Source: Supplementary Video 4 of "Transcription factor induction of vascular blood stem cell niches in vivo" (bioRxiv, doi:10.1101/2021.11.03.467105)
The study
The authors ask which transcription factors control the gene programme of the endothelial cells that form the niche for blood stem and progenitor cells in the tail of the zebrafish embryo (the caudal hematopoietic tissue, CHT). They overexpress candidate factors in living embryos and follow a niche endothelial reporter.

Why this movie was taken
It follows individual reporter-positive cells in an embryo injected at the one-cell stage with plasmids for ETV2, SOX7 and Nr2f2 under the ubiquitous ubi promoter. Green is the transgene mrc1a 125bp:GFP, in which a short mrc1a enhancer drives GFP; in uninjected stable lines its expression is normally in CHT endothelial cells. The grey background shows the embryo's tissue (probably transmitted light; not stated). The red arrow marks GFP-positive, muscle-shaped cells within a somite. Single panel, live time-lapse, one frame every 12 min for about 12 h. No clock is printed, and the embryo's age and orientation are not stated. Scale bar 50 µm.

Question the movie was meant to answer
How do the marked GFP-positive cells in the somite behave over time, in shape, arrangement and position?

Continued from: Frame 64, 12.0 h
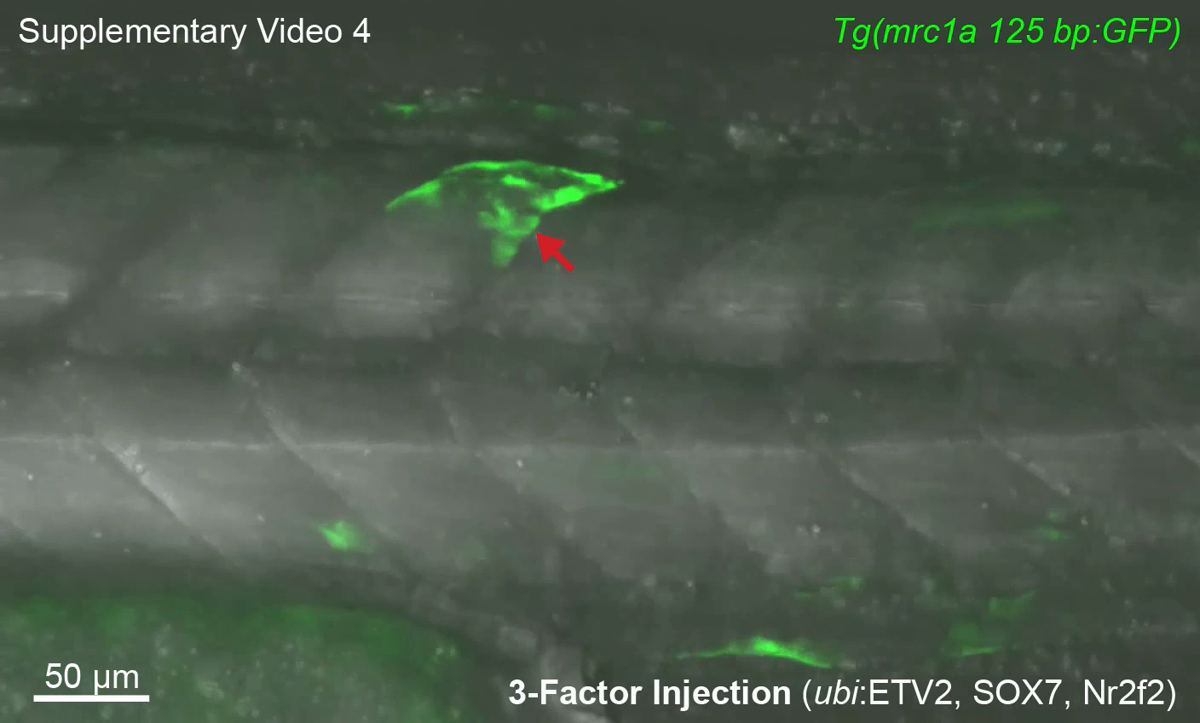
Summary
ETV2, SOX7 and Nr2f2, supplied mosaically, probably drive the 125 bp mrc1a enhancer in cells outside the niche endothelium, so GFP reports enhancer activity but not fate. At 0 h a dorsal somite already holds strongly positive cells, some tapered like muscle fibres and others short and rounded. One short cell probably divides at 1.7–2.3 h, and its two products part, leaving a gap. The short cells form a beaded, more net-like row by 6.1 h. One is ring-like by 9.1 h and opens into branches only after 11.4 h; its neighbour becomes a crescent that touches it from about 10.3 h, and the lowest cell narrows.

The tapered cells keep their sites and strong GFP. Their combined span, long near 95 µm, is about 103 µm by 12 h; stretch of the surrounding muscle accounts for roughly half of this. Ventral somite cells contract by 1.5 h, flatten at 4.4–4.6 h, draw in slightly, and are compact by 9.9 h, with less than half of their starting GFP. In the ventral tail, a probable niche endothelial cell flattens, spreads an anterior sheet from 9.1 h, and draws it into a thin process by 12 h.

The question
The movie answers this partly. The marked cells stay in their somite for 12 h. The tapered cells remain stretched along the body axis, apparently anchored at both ends, as comparison of 0.0 and 12.0 h shows. The short cells change shape and arrangement: a compact group at 0.0 h becomes separate bodies by 3.0 h, a beaded row at 6.1 h, a net with a ring-like cell at 9.1 h, and joined branches above a narrower lowest cell at 12.0 h. No migration or vessel formation is visible, whereas in a companion movie (Supplementary Video 5) a muscle-shaped positive cell shortens, extends a process and moves away. Without membrane, nuclear or lineage markers, overlapping cells cannot be resolved. The control embryo in Supplementary Video 1 shows trunk and tail GFP mainly in the niche, which supports the factors as the cause of misplaced GFP, but no control follows muscle cell shape, so the remodelling itself cannot be assigned to them.

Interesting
First, a short cell rounds, splits and respreads at 1.7–2.3 h. If this is mitosis, the cell is a progenitor or has re-entered the cycle; normal muscle progenitors divide mostly along somite boundaries (PMC6632013), and this cell appears to lie near one. Confidence is moderate; a nuclear histone reporter with muscle lineage tracing would test it.

Second, its anterior product is later ring-like for over 2 h. Muscle fibres converted by Etv2 form large vacuoles before sending out processes (PMC3708712), so this may be the same step. Confidence is low, because a nucleus or unlabelled tissue could also look dark. A membrane marker in three dimensions would separate these.

Third, the ventral somite cells repeatedly change shape and end as one body roughly 17 µm long, compared with about 32 µm initially at the same GFP cutoff. This could be failed spreading, merging in projection, or slow loss of a cell. Confidence is moderate for the shrinkage, since their GFP also dims and blurs while the dorsal cells stay bright, as expected if they sink out of focus, and low for its cause. Membrane and actin markers in three dimensions, with a caspase reporter and uninjected and single-factor controls, would help.

